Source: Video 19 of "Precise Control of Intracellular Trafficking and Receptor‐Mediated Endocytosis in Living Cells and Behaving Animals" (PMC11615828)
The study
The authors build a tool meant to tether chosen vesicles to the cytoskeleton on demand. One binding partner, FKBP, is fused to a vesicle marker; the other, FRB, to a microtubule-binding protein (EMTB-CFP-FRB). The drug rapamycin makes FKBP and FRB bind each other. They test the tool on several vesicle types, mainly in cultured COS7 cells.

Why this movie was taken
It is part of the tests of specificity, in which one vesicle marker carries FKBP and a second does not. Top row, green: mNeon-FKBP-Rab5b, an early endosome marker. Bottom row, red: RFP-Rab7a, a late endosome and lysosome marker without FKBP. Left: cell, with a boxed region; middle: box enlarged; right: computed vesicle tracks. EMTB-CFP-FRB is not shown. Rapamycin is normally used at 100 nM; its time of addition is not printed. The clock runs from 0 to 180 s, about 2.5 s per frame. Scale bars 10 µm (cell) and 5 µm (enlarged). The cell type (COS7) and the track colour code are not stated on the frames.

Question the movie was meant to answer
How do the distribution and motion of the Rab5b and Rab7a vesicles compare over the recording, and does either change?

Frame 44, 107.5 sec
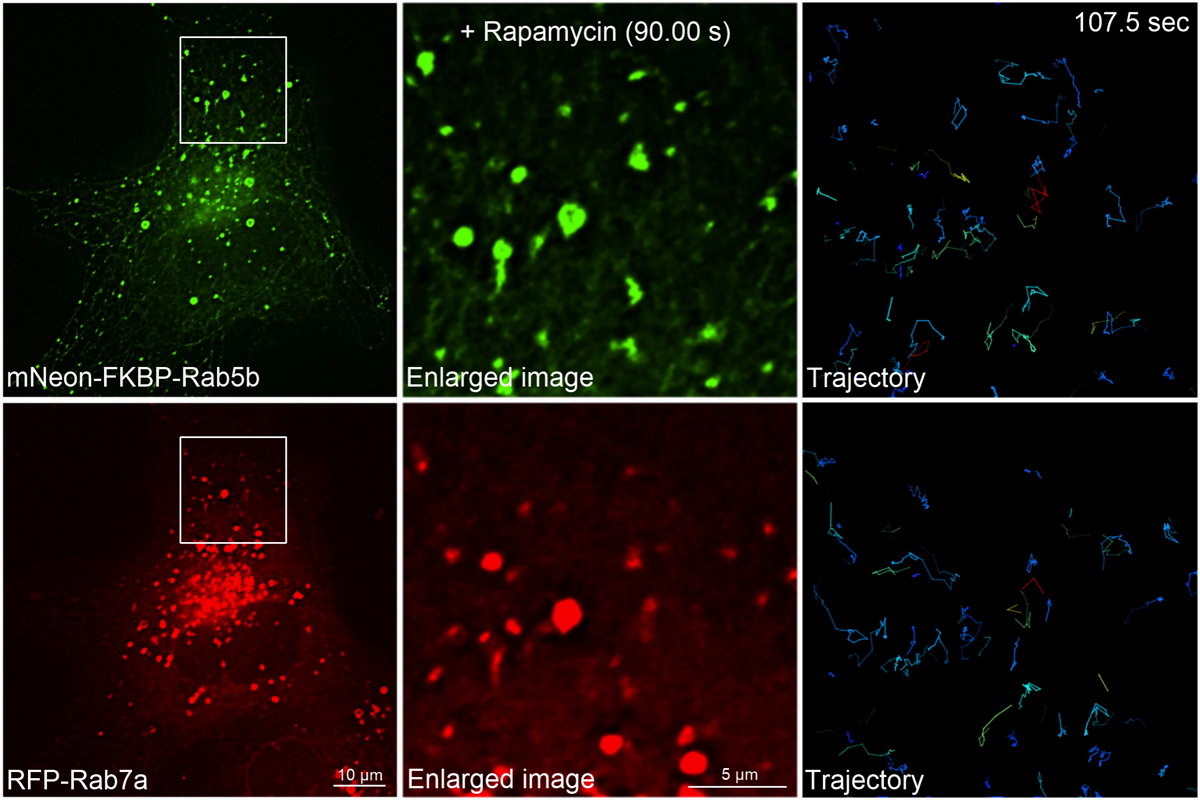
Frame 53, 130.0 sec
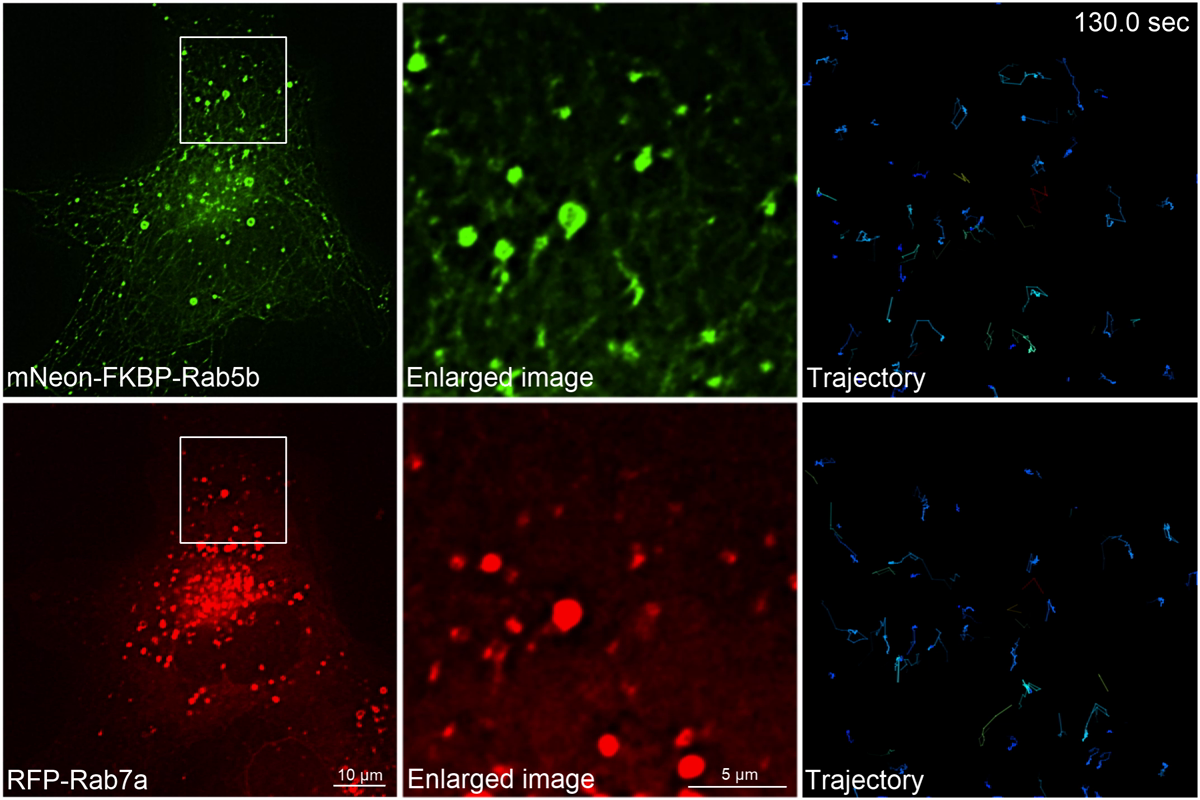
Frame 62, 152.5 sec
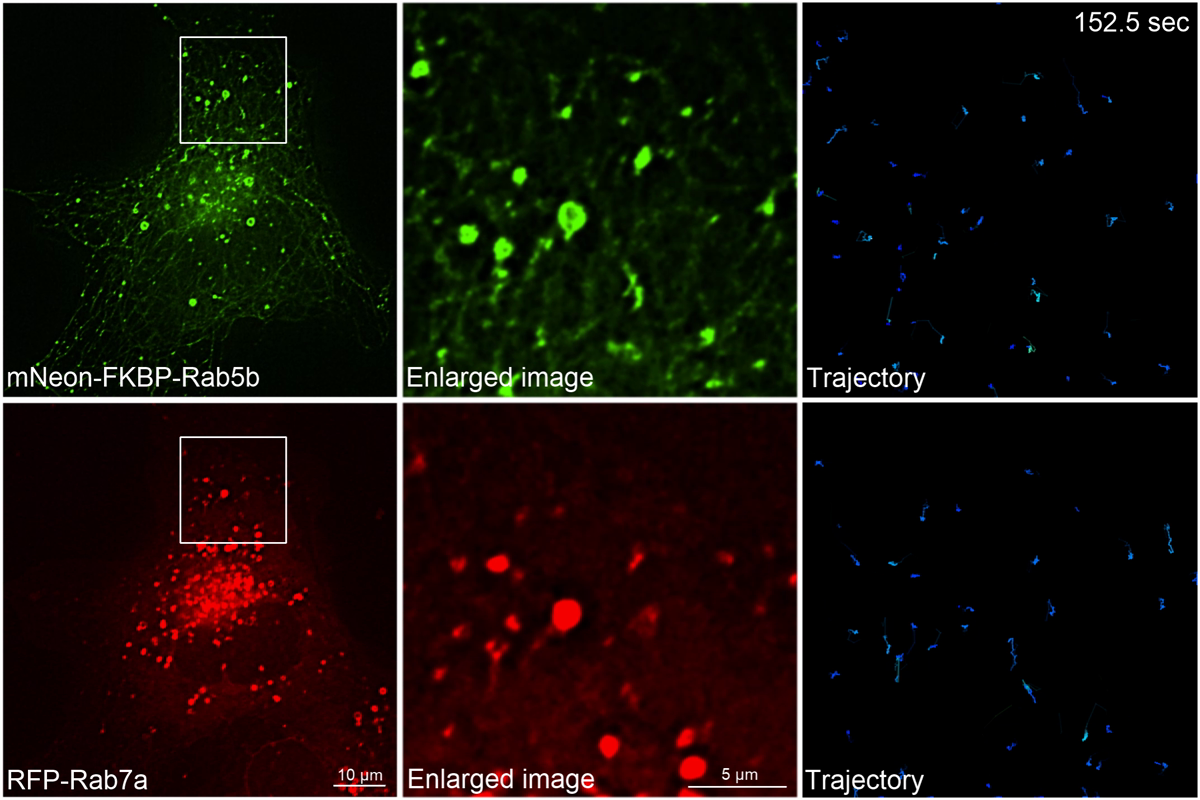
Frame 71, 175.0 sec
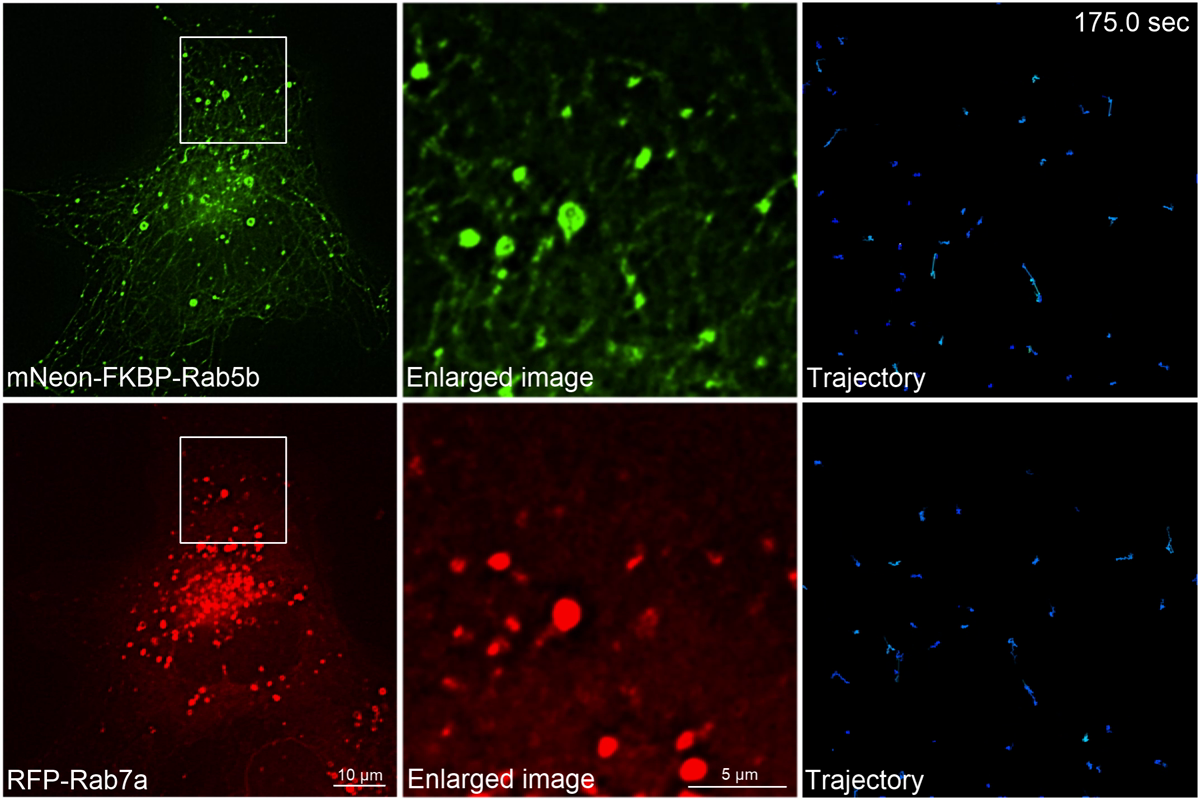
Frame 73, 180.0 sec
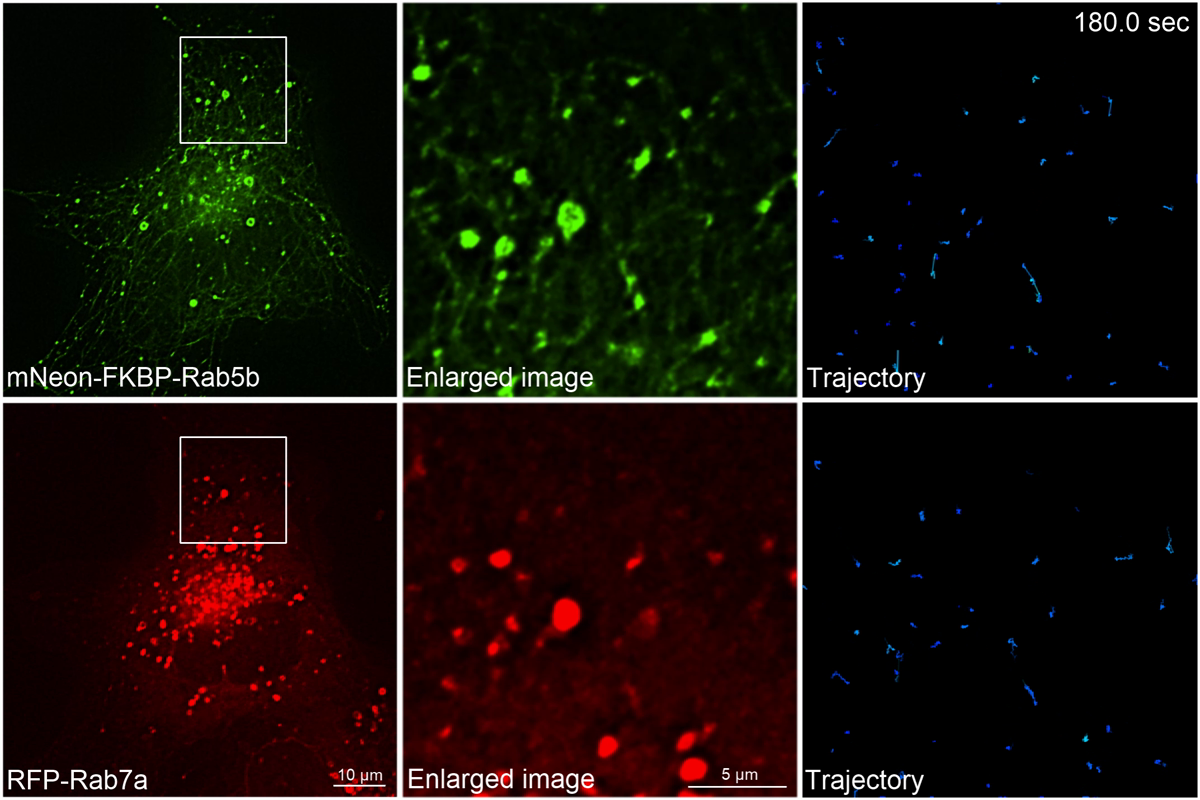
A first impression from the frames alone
A pinned endosome keeps lengthening 20–30 s after transport has stopped and looks forked for a time. Seen: this endosome roughly doubles in length while its neighbours stay still. From about 132.5 to 152.5 s it looks split into two close prongs, then becomes a single beaded line. Inference: membrane may zipper along one or two crossing microtubules through successive FKBP–FRB bonds, so the tether may do mechanical work as well as hold. A motor pulling a free end, or Rab5b coating filaments that touch the endosome, could look the same.

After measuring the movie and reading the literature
One pinned endosome drawn into a beaded thread
After a drug pins early endosomes to microtubules, one of them doubles in length within about 35 seconds, looks forked for a time and becomes a row of beads; whether its membrane is being spread along a filament or the marker is coating the filament is not settled.

The shape change is real, but the decisive tests of its cause are absent: no membrane or cargo dye, no microtubule channel at this endosome, no motor inhibition, and no Rab5b control given rapamycin without a tether.

What is seen concerns one measured endosome in one cell. Already lobed when rapamycin arrived, it measured 1.24 µm at 90 s and 1.43 µm at 100 s, when general motion had reached its floor. It was 2.56 µm at 125 s and then held near 2.5 µm. The first reader was right that it roughly doubled, but growth is confined to about the first 35-45 s after the drug. A short side prong stayed in place from about 122 to 152 s, and the object then parted at necks into a row of beads. Its neighbours held their places, but at least one also became a beaded chain.

Is the strand membrane? The evidence is divided. The label within the object stayed near 47-50 thousand units while it lengthened, the tip gained as the body lost, and the near strand was two to three times as bright as most coated filaments. In wider boxes, however, the label rose by 21-29%, as added coat would give, and early saturation blurs the budget. The outer strand had no Rab7a above background and was about as bright as the brightest coat. The Rab7a marker, which has no FKBP, spread unsteadily and then drew back, so it does not settle the matter.

Both other Rab5b rapamycin movies contain a few similar strands by eye, in cells where microtubules themselves light up. None of three TGN38 movies shows it clearly. In this movie the median endosome shape hardly changed, and long irregular objects occurred before the drug, though less often. Dependence on the drug is therefore suggested, not proved.

The leading reading, about 42%, is that successive bonds spread membrane along a microtubule. Coat on touching filaments (32%) and motor pulling or ordinary tubulation (22%) remain open. The nearest known work shows motor-free spreading of synthetic vesicle membrane along microtubule shafts; what could be new is an instance in a living cell, on one endosome. The source text searched, the supplement and Figures 1, S15 and S16 report speed, tracks and overlap, not this shape change.

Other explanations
1. Protein coat, about 32%: Rab5b from endosome or cytosol coats filaments touching the endosome. FOR: whole beaded filaments light up in S4 and S20; wider-box label rises; distal strand lacks Rab7a; same time course as the coat. AGAINST: near strand brighter than nearly all coat; the body itself thins and divides. A membrane core with a coated outer tip is possible.
2. Motor pulling or ordinary endosome tubulation and fission, about 22%. FOR: motors tubulate and divide endosomes (PMC4071412); the object was lobed and long irregular objects occurred before drug (0.17-0.58 per frame, against 0.91-1.92 after, among about 20). AGAINST: slow extension with a stable plateau just after the drug. Motor inhibition not run.
3. Several touching vesicles parting, focus or display effects, about 4%. AGAINST: a strand grows continuously from one body, flat background.

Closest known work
Nearest, opened: PMC7090928. In vitro, a membrane-bound protein that also binds microtubules spreads giant-vesicle membrane along shafts without motors, as adhesion limited by tension. Same: passive links, slowing extension. Differs: synthetic vesicles, purified parts, membrane dye used. Left as new: only a possible instance in a living cell with an induced link, on 1 measured endosome.
PMC4071412 (opened): review; motor and cytoskeletal forces tubulate and divide endosomes; supports rival 2.
PMC13692045 (opened): recruited BICD2 moves mitochondria, which fragment; motor-driven.
PMC4557341 (abstract only): KIF1A pulls helical tubes in vitro.
PMC7156633 (abstract only): kinesin-1 and scission of early endosome tubules.
Six searches of open titles and abstracts found no endosome stretched by induced tethering; absence is weak evidence.

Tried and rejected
Population elongation is not used as evidence. Fraction elongated: S19 Rab5b 0.15-0.19 to 0.30-0.36; S20 Rab5b 0.31-0.40 to 0.56-0.65 in later bins; S4 Rab5b 0.19-0.23 to 0.62-0.78; S4 peroxisomes 0.60-0.63 to 0.87-0.95. Coat pieces cross the threshold, and burned-in text probably affects frames 39-48 in S4 and S5 (S5 untethered bump 0.35-0.50, unchecked). Non-FKBP markers showed no clear rise: Rab7a 0.15-0.27 to 0.19-0.31, LAMP1 in S20 0.26-0.39 to 0.18-0.31. S19 median elongation barely moved (1.24-1.28 to 1.27-1.29), so this is not a general change of endosome shape.
Repeated frames and brightness drift rejected. Folders other1, other4 and other7 were on disk before I opened them; I listed them, read one frame's size each, and a viewing attempt on other4 was refused. other1 (S17) was later opened properly; other4 and other7 were not analysed.

